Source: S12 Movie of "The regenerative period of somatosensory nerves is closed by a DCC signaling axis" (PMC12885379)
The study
The authors use a laser to cut the centrally-projecting axons of dorsal root ganglion (DRG) neurons in living, anaesthetised zebrafish larvae, film afterwards, and test what DCC, cAMP and Rac1 signalling do in the response to injury.

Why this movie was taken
It is part of a test of Rac1 activity specifically in DRG cells. The larva is 3 days post fertilization, Tg(sox10:Gal4+myl7:GFP);(UAS:LifeAct-GFP), carrying injected UAS:pa-Rac1-mCherry, a Rac1 that is switched on by 445 nm light. It was exposed to 445 nm light every 5 min and bathed in rp-cAMP, a cAMP antagonist. Single greyscale panel, taken to be LifeAct-GFP (filamentous actin in DRG cells, including the growth cone; other cells are also labelled); the mCherry is not evidently shown. Stacks of 40 µm (1 µm steps), shown as projections, every 5 min for 23 h, starting 0.1 h after the cut; clock printed in the frames. Scale bar 10 µm. A red open circle, added by the authors, marks the growth cone where they tracked it.

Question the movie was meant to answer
How do the injured axon, its growth cone and the growth cone's actin signal behave over time when Rac1 is light-activated in DRG cells under rp-cAMP?

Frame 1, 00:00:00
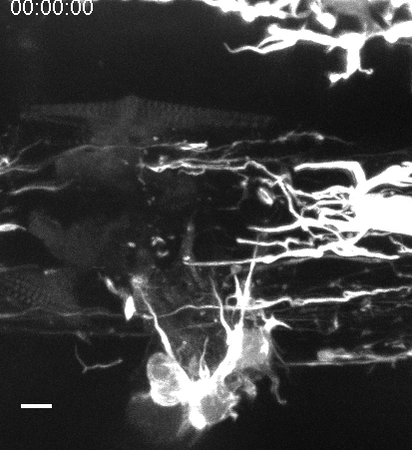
The dorsal root ganglion is a cluster of sensory neurons and sox10-lineage glia beside the spinal cord. Each neuron normally sends a peripheral axon toward the skin and a central axon dorsally, through the dorsal root entry zone, into the cord. Here the rounded cell bodies sit ventrally and send several tapering, actin-rich processes dorsally. The longitudinal fibres may include sensory tracts. The very bright cell with many parallel branches is probably an oligodendrocyte-lineage cell, since sox10 drives expression there too, and the faint striated cells are muscle.

A cut central axon must rebuild a growth cone and cross back into the cord. In earlier zebrafish work, untreated cut axons reached the entry zone, formed only brief actin concentrates and retracted (PMC6996490). Active Rac1 generally promotes branched actin through WAVE and Arp2/3, which drives protrusion. In developing DRG axons, however, light-activated Rac1 suppressed the compact, invadopodium-like actin concentrates used to breach the cord's glial boundary, and few axons entered (PMC6362287). The experiment asks which effect appears after injury, while rp-cAMP opposes cAMP signalling, probably at PKA.

The cut is minutes old. One process ends in a fuzzy, actin-rich tip near short, isolated fragments, so it could be a severed stump beside axon debris, though the frame alone cannot prove this. No growth cone is marked yet. The cell bodies look intact, and one frame cannot show any response to Rac1.

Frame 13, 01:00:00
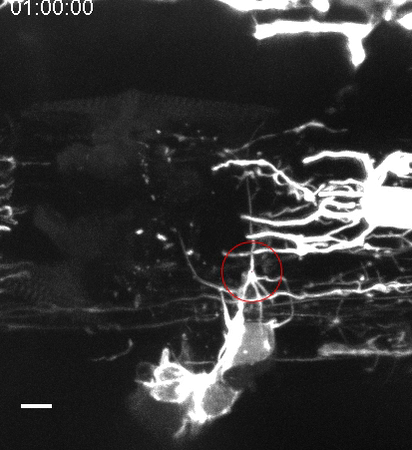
Within an hour the injured ganglion has pulled in one process and rebuilt an actin-rich growth cone on another. The fuzzy-tipped process I suggested as the stump briefly lengthens, then withdraws almost to its cell body by about 50 min. The authors instead mark the tip of the neighbouring dorsal process, so that is the axon to follow, although both may have been injured.

Its thick shaft ends a little further ventrally than at the start, and from about 40 min actin gathers into a compact hub with radiating, filopodium-like extensions. By 50 min one thin spike reaches dorsally, while others spread sideways and back toward the ganglion. The cone is therefore exploring many directions while its hub barely advances. Protrusion fits active Rac1, but injury alone could cause it.

Fibres near the lesion have broken into beads, probably degenerating, and the presumed oligodendrocyte-lineage cell has withdrawn branches from that side.

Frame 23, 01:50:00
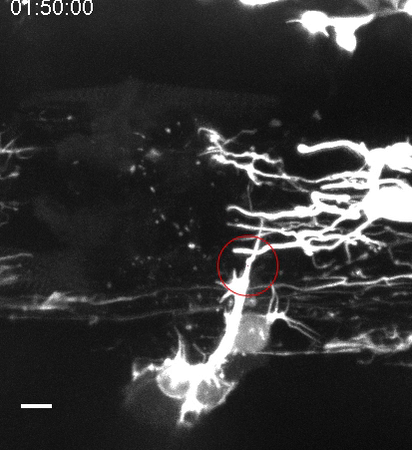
The injured axon is switching from exploring in all directions to consolidating along one dorsal path. The growth cone loses its backward and sideways filopodia between about 01:15 and 01:25, and the long lateral process beside it shrinks away. Actin-rich shaft then fills the gap behind the hub, so by 01:35 hub and shaft form one thick, tapering process. The fine dorsal spike gives way to a shorter, sturdier one. The tracked centre makes no net advance once the tissue's slow dorsal drift is allowed for, so this is remodelling, not outgrowth.

Probably one protrusion is being stabilised, perhaps by microtubules entering it, while the others collapse. Persistent Rac1 activity could support this, but it does not force protrusion on all sides here. The spike overlaps the presumed oligodendrocyte-lineage branches; the projection cannot show contact or entry into the cord.

The adjacent cell body's actin-rich corner sprouts several branches by 01:50, so protrusion is not confined to the marked cone. Dorsally, fine branches reoccupy part of the cleared side.

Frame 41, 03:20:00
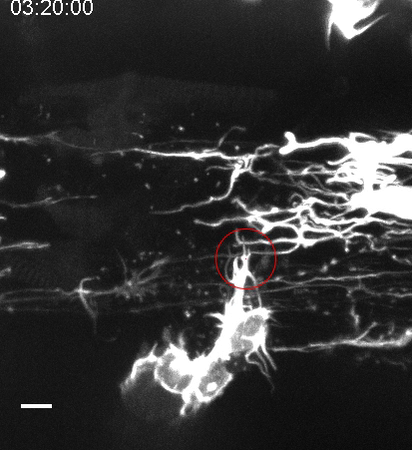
The injured axon has not kept to its single consolidated path. Its growth cone first slips back, then advances and splits. The tracked centre retreats about 4 µm by 02:35 while the fine dorsal spike fades, then regains about 7 µm by 03:05, for a net gain of only about 2 µm. Actin thickens the tip from about 02:50, and by 03:20 the cone is forked, with filopodia curving sideways and back. The consolidation I described was therefore temporary. Rac1 activation could be feeding these protrusions, but without steady adhesion or microtubule support they probably do not become lasting outgrowth. Spinal re-entry still cannot be judged.

The adjacent cell's cortical actin brightens from about 02:35, and it sends branches ventrally, so remodelling extends through the ganglion.

Along the longitudinal tract, a fan-shaped tip, probably another growth cone or a glial process, advances roughly 25 µm toward the lesion, then stalls after about 02:50. Dorsally, presumed oligodendrocyte-lineage processes now cross the cleared region.

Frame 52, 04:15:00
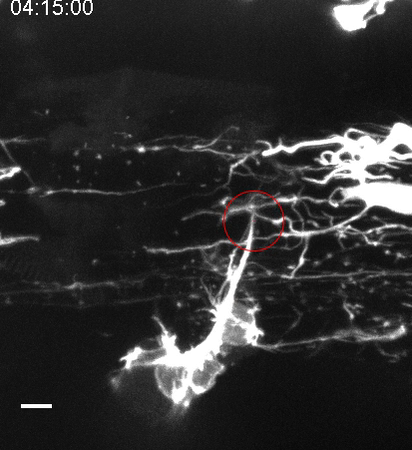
The injured axon commits actin to one leading process, converting a thin exploratory spike into thick shaft. The forked growth cone first slips back about 5 µm by 03:30, with side filopodia beside a thin dorsal spike that already reaches the presumed oligodendrocyte-lineage branches. Actin fills that spike from its base by 03:40, and by 03:50 the tracked centre has moved about 14 µm dorsally while sideways and backward branches largely disappear. The spike's own tip gains only about 6 µm, so most of the advance is consolidation of ground already explored. The leading process then holds its position to within about 2 µm, overlapping the branches, with weaker actin at the tip and a thinner process alongside the shaft at 04:15.

Rac1-fed actin assembly could help fill the spike, probably with bundling and microtubule entry making a straight, stable shaft. The halt may mean a barrier, a contact or a turn in depth. In other work, DRG axons use invasive actin concentrates, not long filopodia, to enter the cord (PMC6362287); entry is unproven here.

The stall of the fan-shaped tip was temporary: after 03:40 it travels roughly 25 µm to beside the injured shaft. The presumed oligodendrocyte-lineage cell thins its network while extending one branch ventrally to the longitudinal fibres.

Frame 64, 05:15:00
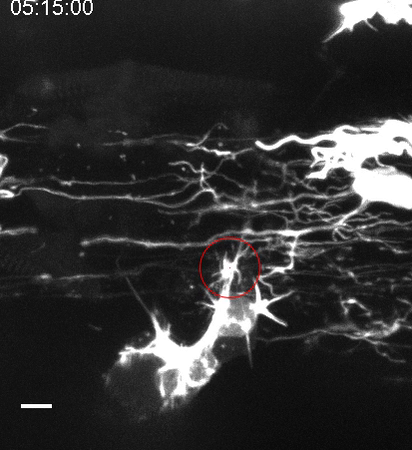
The injured axon loses its dorsal lead by shifting actin from tip to shaft, so the commitment to the presumed oligodendrocyte-lineage branches did not last. The leading process holds until about 04:25, then dims and frays into fine strands by 04:35-04:45. Over the same minutes a hub with long filopodia forms on the shaft, spreading sideways from about 04:30. The tracked centre moves down to that hub at 04:50, about 13 µm further back. Strands still reach dorsally at 04:55 and fade afterwards, so the lead is lost by thinning rather than by the whole tip pulling back. The hub then barely moves.

Because sprouting begins lower down while the tip is still present, the two sites may compete for actin, with too little adhesion or microtubule support to keep the thin strands. Light-activated Rac1 could sustain this sprouting, but it evidently does not anchor the axon. Whether rp-cAMP contributes cannot be told here.

Neighbouring ganglion cells also send out long spikes, most clearly after 05:05. The presumed oligodendrocyte-lineage cell rebuilds its network, and a longitudinal process probably belonging to it extends about 20 µm past the lesion, so the loss is not shared by its surroundings.

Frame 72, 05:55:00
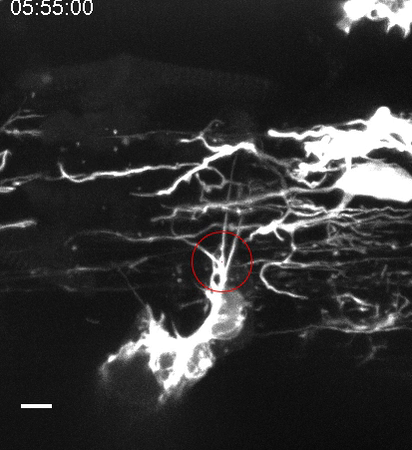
The injured axon is again favouring the dorsal direction, now by sending out very long, thin filopodia rather than moving its body forward. The growth cone first shrinks toward the ganglion, slipping back about 3 µm by 05:30, and its radial filopodia give way to a small dorsal fan. By 05:40 the hub has split into parallel actin strands, and between then and 05:50 one spike lengthens by roughly 20 µm, to some 35 µm beyond the tracked centre. A second dorsal spike and a curved side branch accompany it, yet the centre makes no net advance from 05:15 once tissue drift is allowed for.

Such straight spikes are probably bundled filaments elongating at their tips, perhaps built from a Rac1-driven branched network. They cross presumed oligodendrocyte-lineage branches in projection, which does not show contact or cord entry.

The neighbouring cell's cortical actin flares briefly around 05:25-05:30, and its spikes are gone by 05:50. The presumed oligodendrocyte-lineage cell thickens dorsal branches while its longitudinal process thins.

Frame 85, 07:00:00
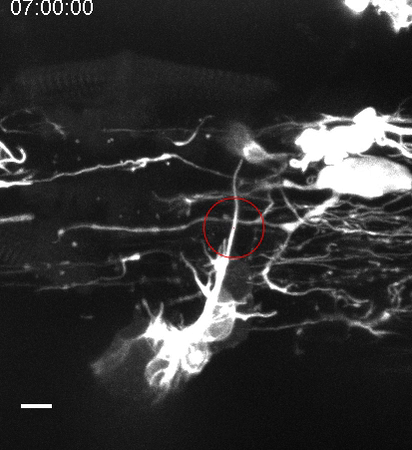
The injured axon is turning one exploratory spike into a real leading process, its second substantial dorsal advance. The longest spike I emphasised at 05:55 is not the one that lasts. It fades by 06:15, while its shorter neighbour persists and thickens from the base. Meanwhile the old hub still sprouts a fan of side filopodia, most clearly at 06:30. The leading process forks briefly at 06:40, then by 06:50 becomes a single actin-rich strand reaching some 20 µm or more past the tracked centre. The centre itself advances about 11 µm, nearly all after 06:30.

Thickening from base to tip suggests that actin bundling, and probably microtubule entry, is stabilising this spike. Rac1 could support the growth, but side branches persist lower on the shaft, so protrusion is not confined to the tip.

The bright dorsal branches shrink to a compact patch, and a faint rounded body appears there, so some branches I gave to the presumed oligodendrocyte-lineage cell may belong to a second sox10-lineage cell. The axon tip ends beside it in projection; contact and cord entry remain unproven.

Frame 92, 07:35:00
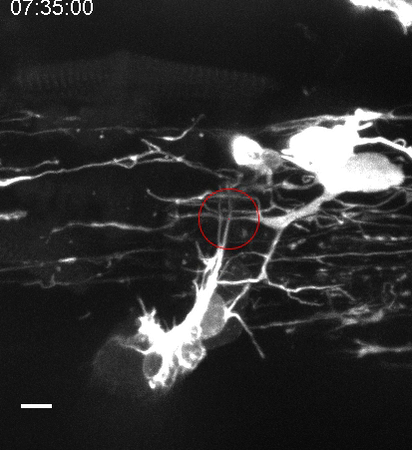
The injured axon's second advance peaks and then starts to fail as the first did, by losing actin before giving ground. The growth cone's tracked centre moves about 11 µm dorsally by 07:20, mostly between 07:05 and 07:10, while the side filopodia lower on the shaft shrink to a small tuft. From 07:25 the leading process dims, and by 07:35 it has separated into two thin, parallel strands. The centre has dropped back about 8 µm, and side filopodia are sprouting along the shaft again.

The stabilisation I inferred at 07:00 was therefore temporary. Actin assembly may be shifting between the tip and the shaft, with too little adhesion or microtubule support to hold the tip. Repeated Rac1 activation could fuel both protrusions, but the frames cannot separate its role from that of rp-cAMP.

Meanwhile the presumed oligodendrocyte-lineage cell extends a side branch about 15 µm to the axon shaft, meeting it in projection by about 07:25. A neighbouring ganglion cell sends out a long ventral spike, and the second dorsal cell brightens.

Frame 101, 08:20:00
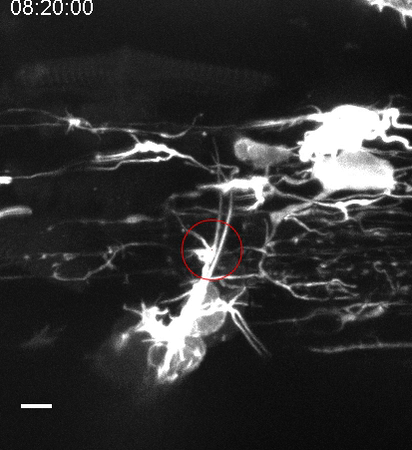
The injured axon relocates its main actin assembly to the shaft while keeping thin dorsal strands alive, so the second advance is only partly lost. The growth cone's tracked centre drops about 10 µm by 07:40, slips slightly further by 07:50, then holds within about 2 µm as an actin-rich tuft with side filopodia forms on the shaft. Unlike the first collapse, both parallel strands persist, and one reaches roughly 35 µm beyond the centre by 08:20. The failure I described at 07:35 therefore overstated the loss: the tracked hub retreated, but the dorsal strands did not.

Bundled actin, perhaps with some microtubules or adhesion, probably holds these strands while Rac1 could feed branching at the tuft. A neighbouring ganglion cell loses its ventral spike, then sends out two of about 20 µm by 08:20.

The presumed oligodendrocyte-lineage cell thins its ventral stalk but keeps its branch to the shaft. From about 08:00 actin builds in processes, probably its own, crossing the strands in projection; this proves neither contact nor cord entry. The second dorsal cell dims.

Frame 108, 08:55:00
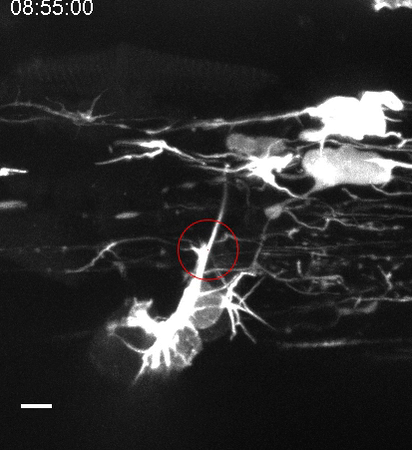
The injured axon is consolidating again, replacing its two dorsal strands with one leading process, but without net advance. One strand shortens stepwise from its tip, to roughly 18 µm beyond the growth cone's centre at 08:30 and 15 µm at 08:35, and is no longer distinct at 08:40. Its partner meanwhile thickens, so the axon appears to withdraw one strand and feed the other. The shaft tuft's side filopodia shorten too, so actin is probably shifting from shaft branching into the dorsal bundle. Because the longer strand is the one lost, dorsal reach falls from about 35 to 27 µm, while the tracked centre stays within about 2 µm. The tip bends sideways at 08:40, then straightens, and the process is thinner by 08:55, so its stability is unproven.

Rac1 could still feed protrusion: the neighbouring ganglion cell expands two ventral spikes into a fan, and ventral cells sprout short spikes.

The presumed oligodendrocyte-lineage processes withdraw from the axon into a star-shaped hub by about 08:40, leaving thin branches near its tip. Because the axon persists afterwards, those thick processes were not needed to hold it. The brightest dorsal cell loses wavy branches and becomes smoothly lobed.

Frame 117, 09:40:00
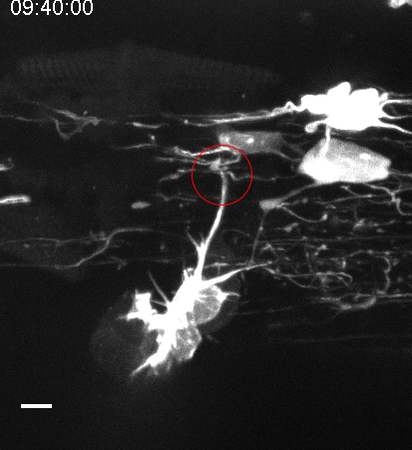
The injured axon rebuilds its failing dorsal strand into a robust, actin-rich leading process, recovering ground rather than reaching new territory. Through 09:10-09:20 the strand dims and shortens by roughly 8 µm while a fork of filopodia opens on the shaft. From 09:25 it thickens from its base and regains its former reach by 09:40, as the side filopodia shrink. The growth cone's tracked centre, steady to within about 2 µm until 09:30, then moves some 24 µm to the strand's tip, mostly because the dominant growth site has shifted there.

Rac1-fed actin assembly is probably competing between shaft and tip, and bundling or microtubule entry may now favour the tip. Small sideways branches surround it, but they could be axonal or glial; cord entry is unproven.

The presumed oligodendrocyte-lineage hub breaks down into fine strands between 09:10 and 09:20, before the axon recovers, so it was not needed for regrowth. The neighbouring ganglion cell likewise loses its ventral fan and consolidates one long process toward the longitudinal fibres.

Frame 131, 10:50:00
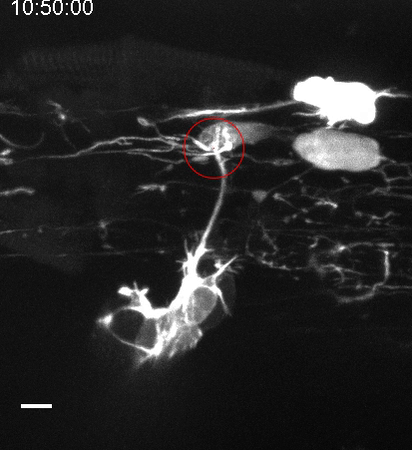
The injured axon now holds its dorsal ground for over an hour, longer than after either earlier advance, and shifts from extending to branching at the tip. The growth cone's tracked centre climbs about 10 µm by 10:05, slips back roughly 4 µm by 10:15, then stays within about 4 µm. The shaft stays continuous but dims from about 10:40 while thick, curved actin-rich arms form at the tip. Rac1 could feed this branching, and microtubules or adhesion probably maintain the actin-poorer shaft; earlier collapses also began with dimming, however, so durability is unproven.

Fine longitudinal processes beside the tip reach roughly 50 µm by 10:50. They resemble the branches DRG axons make along the cord after entry, but the rounded sox10-lineage cell overlapping the tip could own them and some arms, so entry remains unproven.

Side filopodia regrow at the shaft's base. The neighbouring ganglion cell's long process halves, so its consolidation was temporary, while nearby actin-rich processes encircle a dark, rounded space, perhaps an unlabelled cell body.

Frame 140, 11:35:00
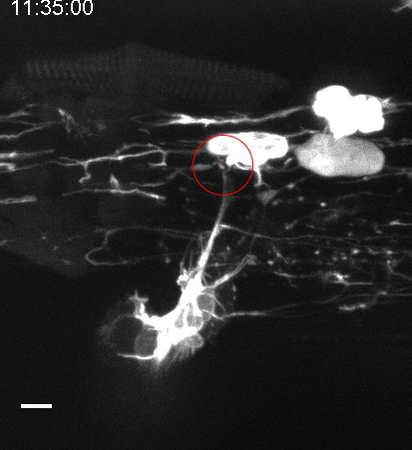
The injured axon keeps its dorsal ground but strips actin from its distal end, while a side branch appears lower on the shaft. Thick arms still crown the growth cone at 11:00, then compact. By 11:20 the distal shaft has dimmed, and at 11:35 only a faint tip remains, although the tracked centre slips just 3-4 µm after allowing for drift. This could be early failure or maturation toward a microtubule-rich, actin-poor axon.

From 11:05 a thin process leaves the mid-shaft and runs among the longitudinal fibres, persisting to 11:35. It is probably a collateral, possibly Rac1-supported, though a crossing process could look alike.

The rounded sox10-lineage cell at the tip builds a bright cortical rim by 11:10, then brightens throughout, followed by the adjoining body. Cortical actin assembly is likely; contact with the axon is unproven. The longitudinal processes now show a gap at the tip, weakening my suggestion that they were axonal branches.

The ganglion's encircling loop opens, while other processes lengthen toward the longitudinal fibres.

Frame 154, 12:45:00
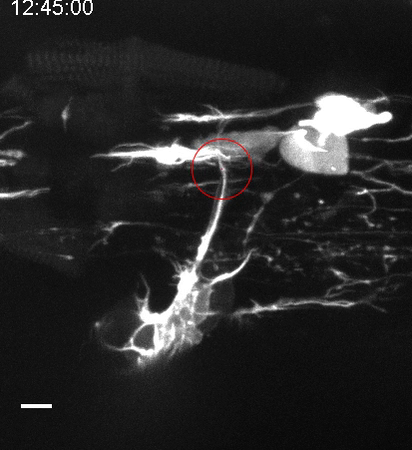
The injured axon reverses its distal loss of actin and shows a thin strand running well beyond its bright shaft, so the loss meant neither lasting failure nor settled maturation. The growth cone's tracked centre drops about 6 µm by 12:00 as the distal shaft fades. Bright actin then refills the shaft from its base upward, and the centre regains about 5 µm. By 12:20-12:30 a strand continuous with the shaft can be traced across the elongated sox10-lineage cell to the dorsal longitudinal fibres, some 15 µm beyond the tracked centre. Since a faint distal shaft survived the fading, probably held by microtubules or adhesion, actin could rebuild along it; Rac1 may feed this assembly. Reaching those fibres in projection does not prove cord entry.

The mid-shaft side branch I called a probable collateral is no longer clearly joined after 11:45, so it withdrew or was a crossing process.

From 12:00 an actin-rich longitudinal process gathers into a hub that travels roughly 15 µm toward the axon, overlapping its tip by 12:35. Since it approaches from outside, it is probably another sox10-lineage process; contact is unproven. The cell at the tip loses its bright actin signal, yet the axon persists.

A neighbouring ganglion process arches outward by 12:00, shortens, then regrows, ending near a beaded process descending from a small dorsal body.

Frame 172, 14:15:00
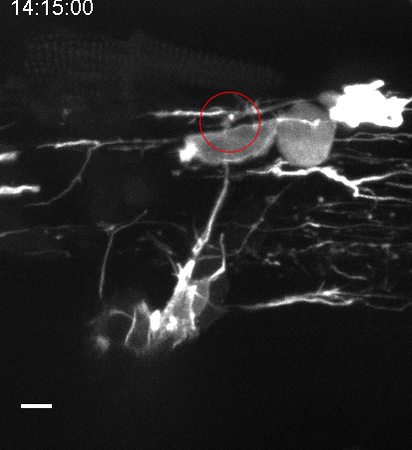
The injured axon keeps a thin dorsal tip beyond the elongated sox10-lineage cell while supporting its shaft with less actin. The growth cone's tracked centre jumps about 14 µm dorsally between 13:00 and 13:15, then stays within about 2 µm for an hour. The strand across the cell had already reached that level by 12:30, so the jump is mostly a shift in the tracked site onto existing axon, not new growth. The shaft thins as side filopodia persist at its base, so Rac1-fed protrusion may continue there while microtubules or adhesion hold the distal axon. The tip is small and partly hidden by the overlying cell, so cord entry remains unproven.

The hub beside the axon shrinks to a patch at the end of that cell, and so probably belongs to it. Nearby, a longitudinal process reaches the shaft in projection by 13:45, then thickens further away.

By 13:45 a thin process links the ganglion's edge with the longitudinal fibres, probably another exploratory branch, although its direction of growth is unclear.

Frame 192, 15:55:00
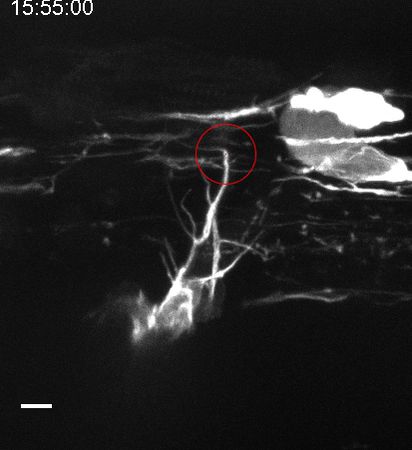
The injured axon gives up its thin dorsal tip and moves protrusion down to the shaft, where it now branches widely. After the elongated sox10-lineage cell moves off, a faint strand joins the bright shaft to the tip from about 14:50, supporting the tip's identity as axonal. That strand fades between 15:05 and 15:15, and at 15:20 the growth cone's tracked centre drops about 9 µm to the end of the bright shaft, holding there within about 1-2 µm. The remaining distal shaft stays actin-rich while mid-shaft filopodia at 15:20 become several long, curved branches by 15:55. Rac1-fed actin may therefore still drive sprouting while the thin tip lacked adhesion or microtubule support.

The sox10-lineage cell contracts with a bright actin cortex from about 14:30 and crawls roughly 17 µm away by 15:05, just before the tip is lost. Losing a substrate could contribute, but the axon outlasted earlier departures, so the timing may be coincidence.

Beside the shaft, a second process appears by about 15:10 and strengthens, probably from a neighbouring ganglion cell. The thin link at the ganglion's edge disappears by 14:50.

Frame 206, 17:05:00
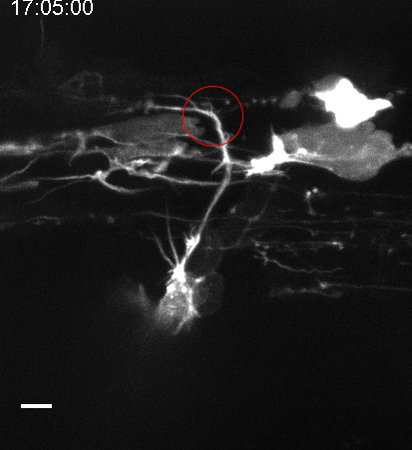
The injured axon reverses its retreat and for the first time clearly turns from dorsal growth into a longitudinal course. The growth cone's tracked centre climbs about 13 µm in steps. Several dorsal strands fork from the tip by 16:30, and one bends sideways by 16:40. By 17:05 it is an actin-rich process running about 20 µm along the cord's axis, apparently continuous with the shaft. DRG axons turn this way after entering the cord, so this is the strongest hint of entry yet. A sox10-lineage cell arrives beside the tip by 16:20, however, and could own or guide part of the process.

The shaft's long branches withdraw by 16:40, the neighbouring second process is gone by 16:55, and the shaft thins, leaving a tuft and a few spikes near the ganglion. Rac1-fed actin assembly is therefore probably favouring the distal axon, with microtubules holding the shaft.

On the other side, another sox10-lineage cell extends processes to the shaft from 16:20, then builds a thick, actin-rich foot beside it. Contact is unproven.

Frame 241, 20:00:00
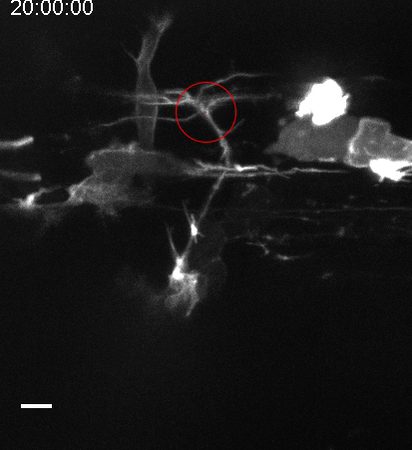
The injured axon holds its dorsal position and converts its single longitudinal turn into a branched arbor, now spreading both ways along the cord's axis. The growth cone's tracked centre ends only about 2 µm away. The original sideways process weakens and the tip becomes a small forked star by 18:30. By 20:00, thin branches reach roughly 30 µm one way and 20 µm the other. DRG axons bifurcate like this inside the cord, and earlier work scored entry by such bifurcation but confirmed it in cross-section (PMC6362287). The arbor therefore strengthens the case for entry, while depth here is unresolved.

Between 17:35 and 18:30 the shaft also sprouts long side branches, mostly gone by 19:30. Rac1 could feed both sites, while bundled actin or microtubules probably retain the distal branches.

The sox10-lineage cell's foot withdraws, returns to the shaft by 18:45-19:00, then leaves as the axon persists. Processes crossing the shaft at 20:00 probably belong to the opposite cell. A spindle-shaped cell beside the ganglion extends a long dorsal process, forked beyond the arbor by 19:10. Its body releases the ganglion from about 19:30 and by 20:00 lies level with the arbor, roughly 45 µm further dorsally. It is migrating, probably as a ganglion-derived glial or other neural-crest cell.

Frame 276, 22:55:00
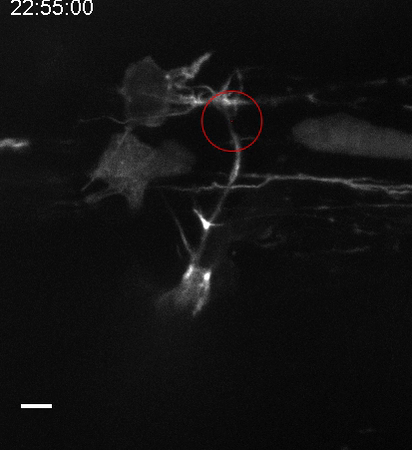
The injured axon ends this interval with its dorsal arm and branching tip intact, though its arbor is still remodelling. The growth cone gathers into an actin-rich star by 21:00. The tracked centre then drops in two steps, about 7 µm by 21:30 and some 12 µm in all by 22:00-22:05, before regaining about 11 µm by 22:25 and slipping roughly 5 µm again. The branching hub stays beyond it throughout, so these are mostly shifts in the tracked site. One longitudinal branch appears to reach some 60 µm by 21:55, then becomes faint and patchy. The shaft dims distally at 21:30 without disconnecting, probably held by microtubules or adhesion. A persistent tuft near the ganglion shows protrusion never became confined to the tip. Rac1 could feed both sites despite rp-cAMP, but cord entry remains unproven.

The migrating spindle-shaped cell rounds up beside the arbor, its surface knobbed by 20:45-21:00, and sends processes to its hub, so some branches I called axonal may be its own. The brightest dorsal cell shrinks in place from about 20:20 to a small fragment and is gone by 21:00, which looks more like death and clearance than crawling away, although sinking out of the imaged depth is possible. Longitudinal processes retract near the shaft, then re-extend across it.

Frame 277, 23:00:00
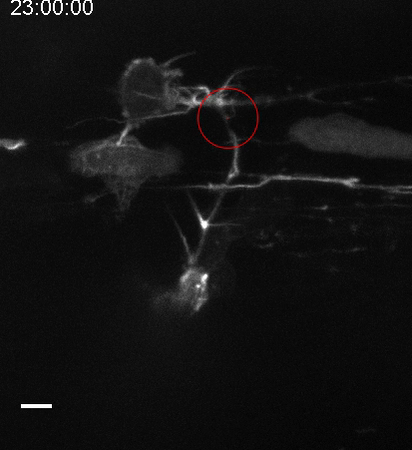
The injured axon keeps its dorsal arm and hub in these last five minutes, while its fastest protrusion is back near the ganglion. The growth cone's tracked centre is essentially unmoved. On the proximal tuft, the dorsal spike lengthens from about 7 to 12 µm and the sideways one from about 5 to 11 µm, roughly 1 µm per minute, which fits filopodial actin assembly at the tips. The shaft above thins, leaving a small actin-rich kink beside the longitudinal fibres. Rac1 could feed the tuft. In the study's unlit PA-Rac1 larva under rp-cAMP (S11, filmed for 15.7 h) the marked growth cone stayed a compact actin spot, but one larva per condition leaves the role of Rac1 unresolved.

The rounded sox10-lineage cell trades its thick ruffled arm for a thin spike, brightens its cortex and keeps looped processes at the axon's hub, so ownership of those branches remains uncertain. The paler cell below it spreads.

Over 23 h the axon repeatedly lost and regained ground, ending with a persistent dorsal arm but no proven cord entry.

